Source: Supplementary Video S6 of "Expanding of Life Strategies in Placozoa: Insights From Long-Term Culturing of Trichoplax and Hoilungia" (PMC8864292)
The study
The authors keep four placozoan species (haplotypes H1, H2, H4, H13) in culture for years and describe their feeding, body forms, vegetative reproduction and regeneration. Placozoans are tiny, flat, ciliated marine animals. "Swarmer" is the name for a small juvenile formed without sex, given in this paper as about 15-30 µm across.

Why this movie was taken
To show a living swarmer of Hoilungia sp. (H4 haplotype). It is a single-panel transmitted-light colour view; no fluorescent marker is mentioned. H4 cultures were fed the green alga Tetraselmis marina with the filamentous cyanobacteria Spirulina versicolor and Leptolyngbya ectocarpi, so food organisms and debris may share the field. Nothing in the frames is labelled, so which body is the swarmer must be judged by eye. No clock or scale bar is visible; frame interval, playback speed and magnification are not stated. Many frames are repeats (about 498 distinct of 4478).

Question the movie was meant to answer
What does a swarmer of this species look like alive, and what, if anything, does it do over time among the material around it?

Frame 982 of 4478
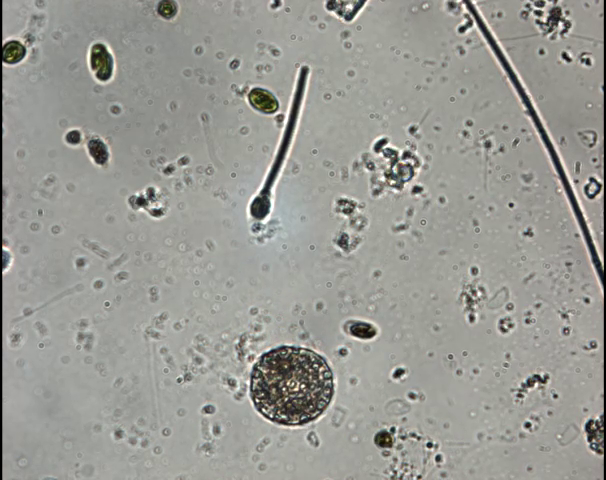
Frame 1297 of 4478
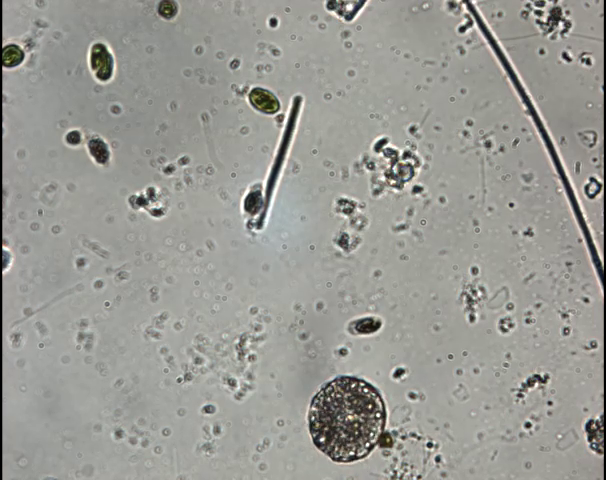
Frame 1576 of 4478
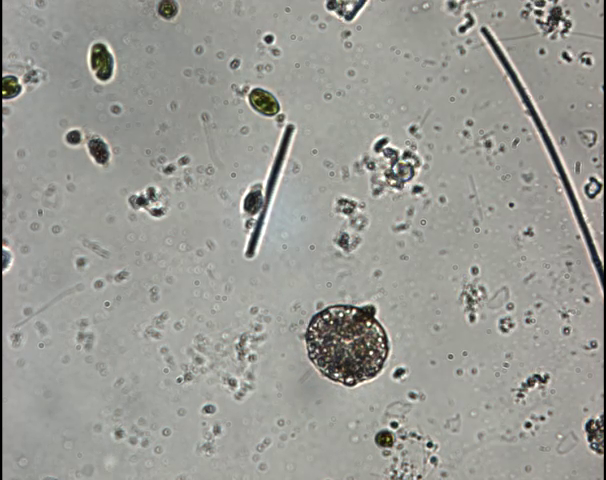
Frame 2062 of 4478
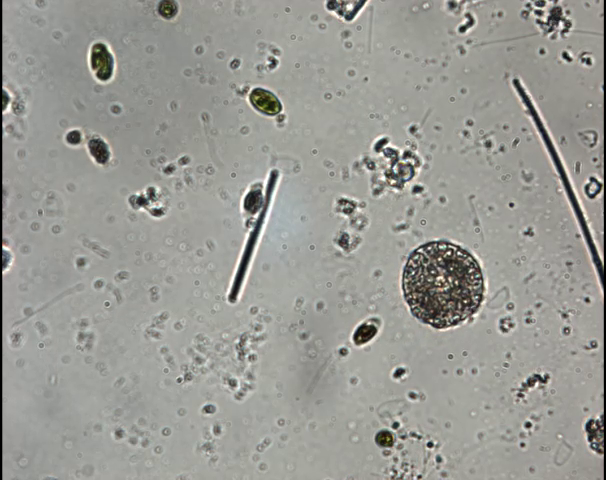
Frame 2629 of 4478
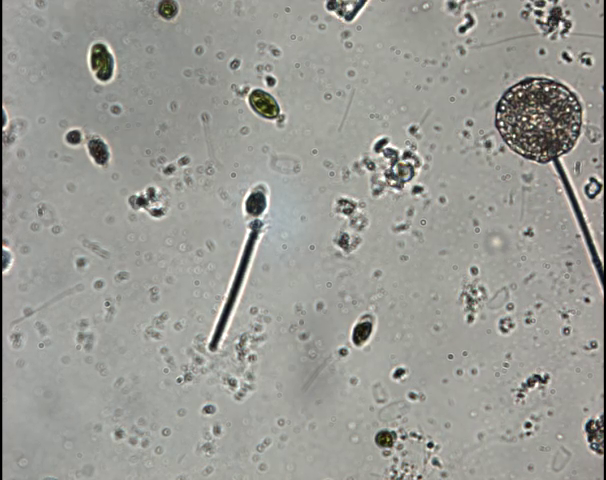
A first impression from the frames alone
The body dents, loses apparent area and goes lumpy on the side opposite the alga, then fully recovers. Seen: the outline changes from round (1576) to narrow and notched (1662, about 1737, 1790), the rim far from the alga becomes lumpy, apparent area falls by about a fifth (from the notes), and the body is round again by 2045-2062. Known: adult placozoans have fast contractile epithelial cells. Inference: passive yielding would explain a dent at the contact but not easily a loss of area plus crumpling on the far side. Coordinated contraction or folding is favoured, so a juvenile this small may already fold. Tilting of a disc could account for part of the area loss.

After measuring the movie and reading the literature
Tiny placozoan juvenile narrows at alga, then recovers
In one clear event, a placozoan juvenile about 0.03 mm wide becomes narrower and dented at a stuck alga, slides across it and is round again; it looks like a soft disc tipping and bending, and whether it does so actively was not tested.

The question that matters, whether the animal contracts, cannot be answered from this movie: there is no side view, no clock and no relaxed or drugged control. What can be said rests on one clear event in one animal.

The juvenile is a granular disc, about 28 µm across in a published panel of the same form. At one dark alga its projected area falls from 5644±100 to 4590±67 pixels, a dent faces the alga, and the far edge becomes roughly twice as bumpy. It is round again, at 5656±68 pixels, after leaving. The first reader's observation is therefore confirmed, though the change starts earlier, near frame 1521, and ends earlier, by about 1953-1969.

The geometry weakens the argument for contraction. Nearly all the loss is in the short axis (82.0 to 68.5 pixels), while the long axis changes by 2%. The interior darkens as the outline shrinks, and summed optical density holds within about 10%. A disc that tips or bends out of the plane would look like this, and its far rim, seen obliquely, would show granules as bumps. The alga stays almost in place and lies within the body outline before emerging on the other side. I infer that the body climbs over it.

Several results count against a simple story. The body narrows at only 2 of 7 contacts, this alga and an earlier debris clump; an earlier contact with the same alga did not narrow it, so touching is not sufficient. Summed density is not steady, and dips to 3572 at frame 1737. The long axis and perimeter shrink a little too. The dent is obvious by eye, but its measured depth is inflated by the alga, and a smoother mask does not register it.

Rigid tilt alone is unlikely, because the kidney outline needs some bending. Video 5, the other H4 swarmer, shows similar shapes repeatedly, and at 2377-2473 the dent remains across a gap from the alga. That is by-eye evidence, but it keeps active cupping alive. The H2 swarmer in Video 4 shows nothing like it, and Video 3 cannot test it. The count is 2 of 2 H4 swarmers and 0 of 1 H2, too few to speak of a species.

The source paper mentions exploratory and feeding behaviour of swarmers and pictures one lobed body. Supplementary Images 1-8 and Video 14 were not opened. Adult Trichoplax is known to fold and to make deep ventral folds after lysing algae (PMC4558020). What is left is one measured narrowing and recovery in an animal of about 30 µm: a modest extension whose cause is untested.

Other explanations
1. Active coordinated contraction or folding as main cause (about 0.3; untested). For: dent plus far-side lumps; only 2 of 7 contacts produce narrowing, so the body's own state may matter; in Video 5 a dent persists without touching the alga; adults fold and contract. Against: no loss of area in three dimensions is shown, and the long axis is nearly constant.
2. Rigid tilt alone (about 0.07). For: near-constant long axis, roughly conserved density, solidity 0.97-0.98 in the smoother mask. Against: kidney outlines by eye at 1697-1737 and in Video 5.
3. Passive in-plane squeezing (about 0.02). Against: the other axis should lengthen and does not.
4. Focus, splice or segmentation artefact (about 0.01). Against: no cut in 1265-2497; the same mask gives 5519±81 and 5627±73 px when the body is free.

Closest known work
Nearest: PMC4558020 (opened in passages). Adult Trichoplax changes overall shape and folds while moving, and forms deep invaginations or folds of its ventral surface after lysing algae. Same: a placozoan bends around food. Differs: adults, another genus, and folds follow lysis; no lysis of the alga was seen here.
PMC10133484 (opened in passages): adult feeding cycles of about 10-20 min with area rising at the start and contraction at the end; cites Armon et al. 2018 for contraction waves. Differs: adults, whole-body area.
PMC8864292 (source, opened): same animals, no shape analysis found.
PMC5612019 and PMC5771587: abstracts only. Armon 2018 was not found in the search.
Left as new: one measured narrowing and recovery in a swarmer of about 30 µm. No paper measuring this was found in the searches, which cover only open papers.

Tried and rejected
First segmentation followed filament and debris and was discarded. One script gave no output, rerun as a check. First lumpiness run used a wrong alga position, so its values, including those for frames 1-180, are not used; redone in a check. Video 5 outlines leaked, so that movie is by-eye evidence. Tilt angle, summed density and dent depth cannot by themselves separate tipping from folding.

